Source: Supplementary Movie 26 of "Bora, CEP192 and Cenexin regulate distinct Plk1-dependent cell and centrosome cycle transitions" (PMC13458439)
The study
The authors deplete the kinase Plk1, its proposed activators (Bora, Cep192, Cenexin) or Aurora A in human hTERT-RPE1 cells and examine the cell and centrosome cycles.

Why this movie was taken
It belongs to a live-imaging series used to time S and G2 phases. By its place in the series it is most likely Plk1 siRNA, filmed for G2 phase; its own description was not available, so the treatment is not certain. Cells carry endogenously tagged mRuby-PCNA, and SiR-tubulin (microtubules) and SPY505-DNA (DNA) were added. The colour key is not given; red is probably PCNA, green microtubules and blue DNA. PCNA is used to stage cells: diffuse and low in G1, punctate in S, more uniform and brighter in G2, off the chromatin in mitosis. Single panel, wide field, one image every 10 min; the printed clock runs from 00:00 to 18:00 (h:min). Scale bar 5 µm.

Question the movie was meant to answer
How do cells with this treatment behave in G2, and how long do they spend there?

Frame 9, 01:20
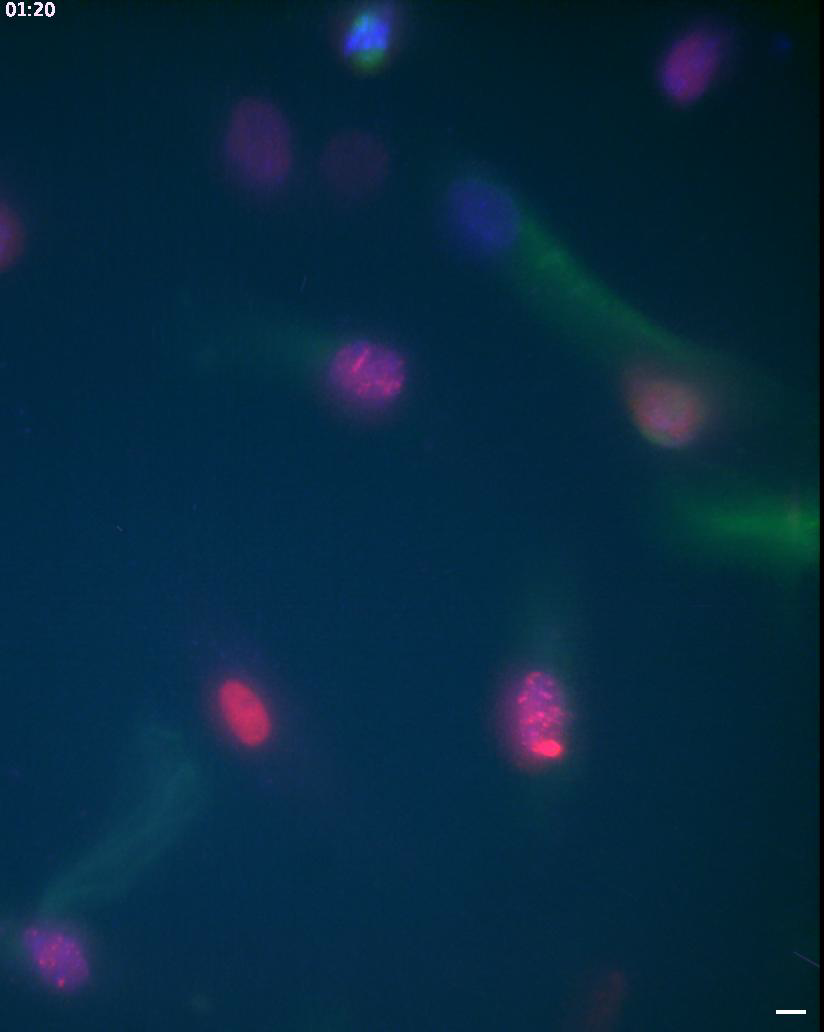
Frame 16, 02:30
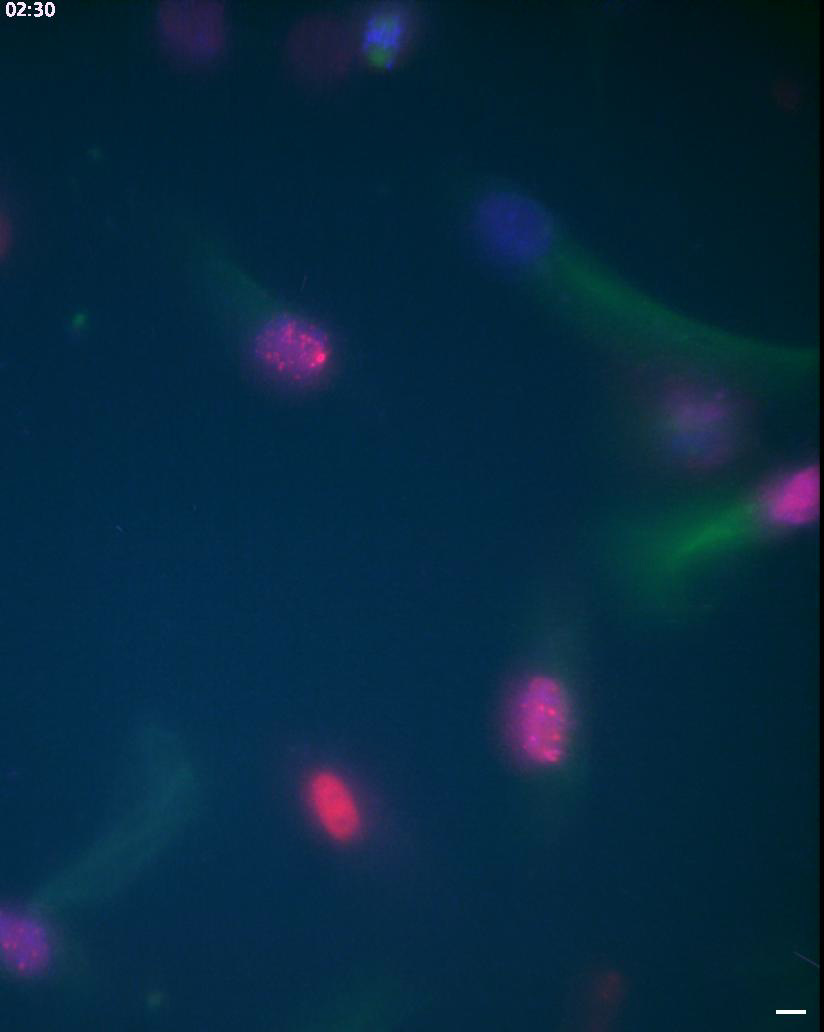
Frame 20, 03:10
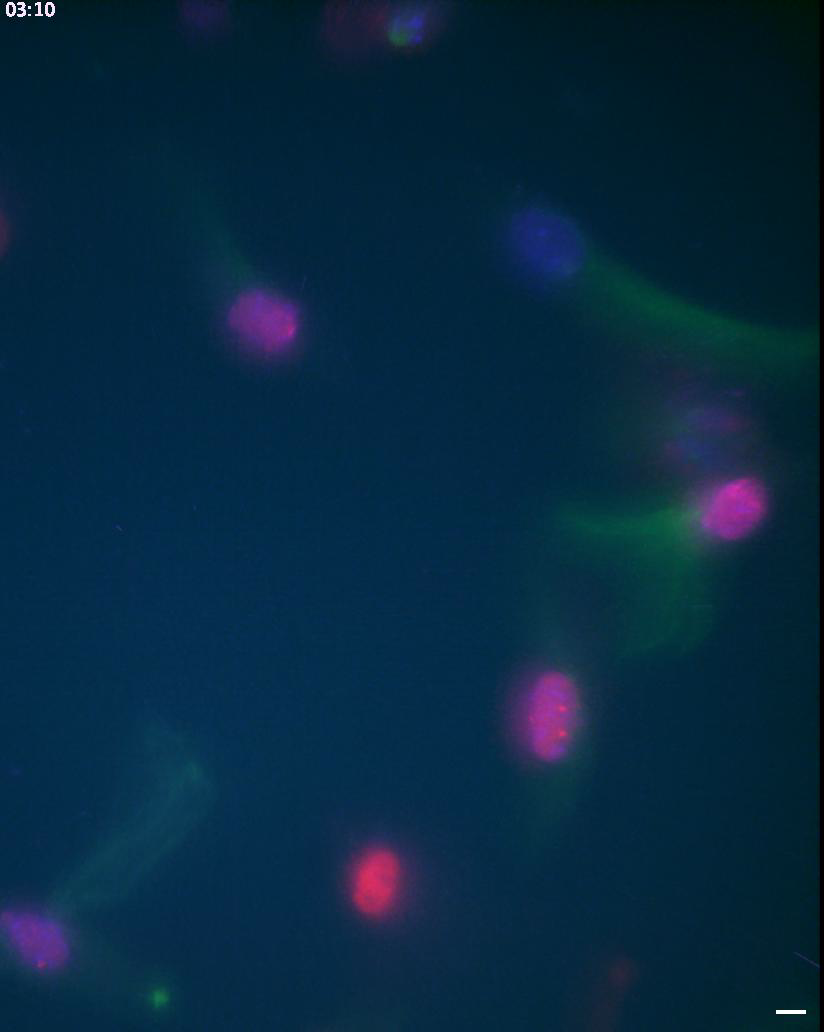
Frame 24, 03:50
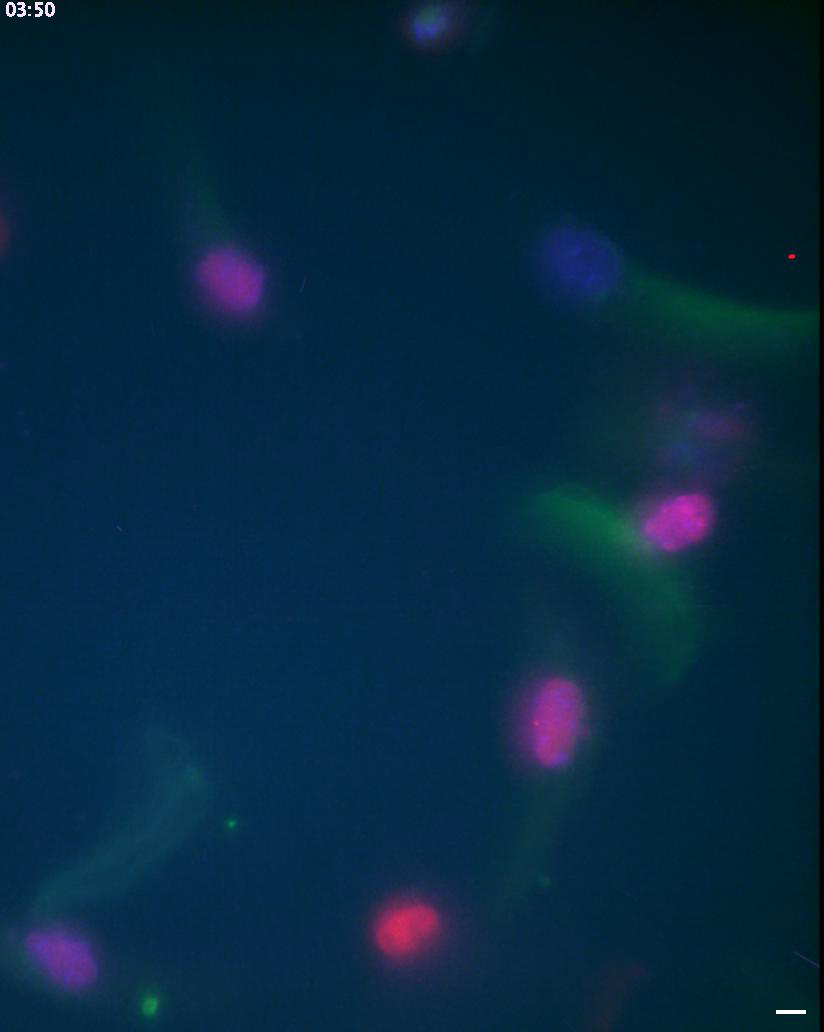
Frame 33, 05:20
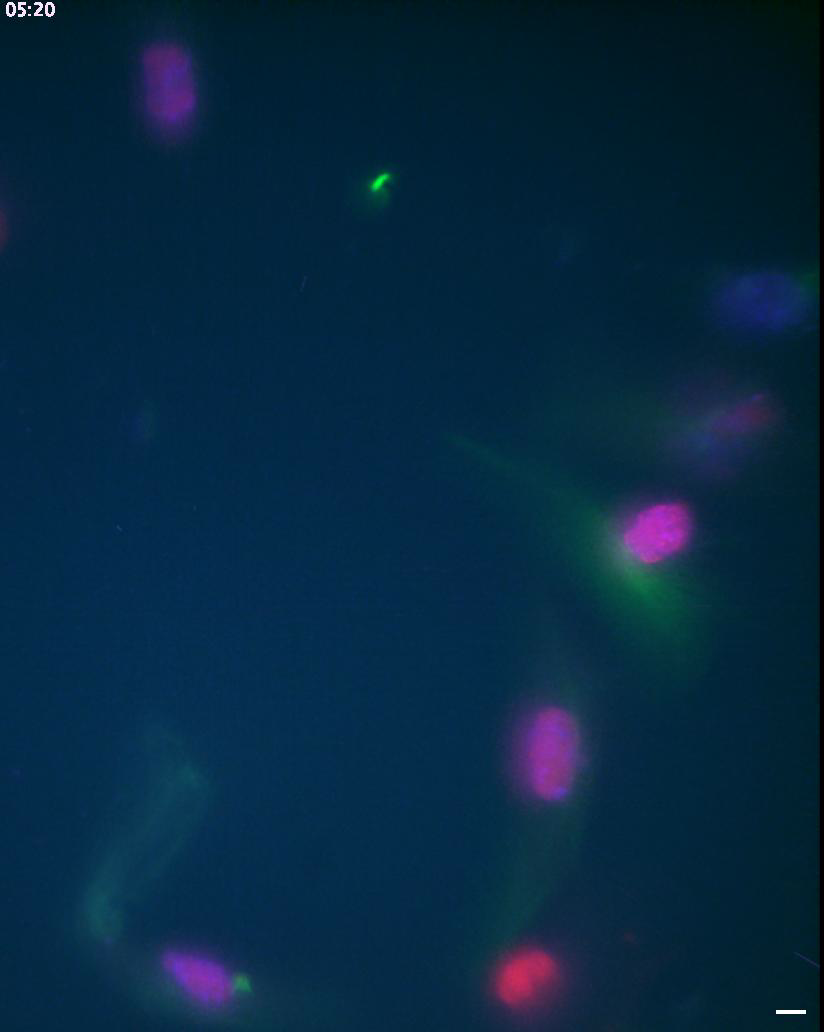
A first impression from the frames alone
A cell stays in interphase for more than 17 hours after its last PCNA foci and never enters mitosis. Seen: PCNA spots are gone by about 00:20. The clamp then stays diffuse and nuclear to 18:00, while the nucleus migrates across much of the field without visible condensation. Known: RPE1 cells average about four hours in G2 [PMC6423720]. Inference: Cdk1 activation fails or is very slow, or the cell has left the cycle from a 4N state. The central-lower cell, undivided almost nine hours after its last focus when it left, points the same way. The values are minimum times, the treatment is not confirmed, and identity rests on tracking past a neighbour around 05:00-07:40.

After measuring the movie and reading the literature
Long wait before division, already in the paper
One cell lacking the kinase Plk1 finishes copying its DNA and then stays undivided for at least 17 hours 40 minutes, which is real, but the paper shows this very cell in a figure and plots the same long delay for 70 cells.

What cannot be tested comes first: nothing in this movie reports Cdk1 or cyclin B1, and no rescue was filmed. The cause is therefore inferred. The wait itself is seen.

A normal RPE1 cell waits about four hours after copying its DNA and then divides. In this movie, confirmed as Plk1 siRNA filmed for G2, one cell (1 of 1) loses its last PCNA spots by 00:20 and is still a whole, sharply bounded nucleus at 18:00. That is at least 17 h 40 min without rounding, PCNA release or daughters. The feared mix-up at 05:00-07:40 did not happen: the two nuclei stay apart and differ in colour. The last thirteen frames were placed by hand. Of the four other nuclei measured, only the central one outlasts the control range, about ten hours before it leaves; the other three were seen for too short a time.

The control cell has a spindle at 04:30 (1 of 1). The followed cells in the siBora and triple-depletion movies wait about 16 and 20 hours (2 of 2). So in these few cells the wait goes with loss of Plk1 or its activators rather than with the filming.

The paper already has it. The siPlk1 row of Fig. 3D is this same cell at the same clock times. Fig. 3E plots 70 siPlk1 cells with a median near 22-23 h by eye, so this cell is ordinary, near the lower quartile. Fig. 5C, D shows a related delay after Aurora A loss. Earlier Plk1 inhibitor work found that 47% of RPE-1 cells never entered mitosis, or that only 8% did at higher doses. Nothing is left as new.

Some measurements speak against going further. Nuclear PCNA falls to 55% of its start while the nucleus enlarges, which might suggest exit from the cycle. But the right cell fell to 60% and recovered, so focus or flattening can do this. The slow condensation reported under Plk1 inhibition is not seen, although this cell takes up too little DNA dye to judge it.

One caution about scoring remains. The last siPlk1 panel shows an intact nucleus, and the siBora and triple-depletion movies (2 of 2) end in a compact PCNA-bright body that looks more like death than mitosis. The Methods define G2/M by PCNA leaving chromatin and do not say how undivided or dying cells were counted. That is a question, not a finding.

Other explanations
1. Exit from the cycle from G2 (4N, senescence-like): about 10%. For: PCNA falls to x0.55 and the nucleus enlarges. Against: the right cell fell to x0.60 and recovered, so focus, flattening and bleaching can explain it; no exit marker.
2. Tracking error: under 3%. Against: checks. For: frames 97-109 rest on hand placement.
3. Mitosis missed between 10-min frames: under 2%. No doublet, no rounding, no PCNA release.
4. Light or dye toxicity as main cause: about 8%. For: brightly stained, probably dead cells appear in the movies. Against: the control divides on time under the same stated method and the target takes up little dye.
5. Less than 4N DNA: under 5%. It ended S phase with late-type foci; dye uptake is too uneven to measure DNA.

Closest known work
PMC13458439 (source, opened): same cell in Fig. 3D, population in Fig. 3E. Nothing is left as new except the untested question of this cell's fate after 18:00.
PMC4742190 (opened, passages): RPE-1 with the Plk1 inhibitor BI 2536, 47% of 100 cells never entered mitosis in a 72 h experiment. Same outcome; inhibitor and H2B instead of siRNA and PCNA.
PMC11962124 (opened, passages): Plk1 inhibition in RPE1 delays entry by 4-6 h and only 8% enter at higher doses in 24 h filming; slow Cdk1 rise measured in HeLa; gradual condensation. Same block; no condensation seen here, with the stain too weak to tell.
PMC6423720 (opened, passages): G2 of 3.4-4.0 h across RPE, U2OS and H9 cells with a PCNA reporter; normal baseline.
PMC5418196 (search abstract only): exit from G2 after DNA damage; same kind as rival 1, different trigger.

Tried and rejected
A tracking swap at 05:00-07:40 (rejected). The automatic track at frames 97-109 was discarded because it jumped to the multilobed cell. PCNA fading as a sign of exit: weakened by the right cell's reversible fall. DNA content from SPY505-DNA: rejected, since uptake differs several-fold and rises with time in other cells. Brightness percentiles in the control movie: unusable as a single-cell measure because neighbours enter the frame. Side point: the siBora and triple-depletion movies (2 of 2) end in a compact, PCNA-bright nucleus with no spindle visible, more like death than the PCNA loss the Methods use for G2/M; a caution about endpoints from two cells.

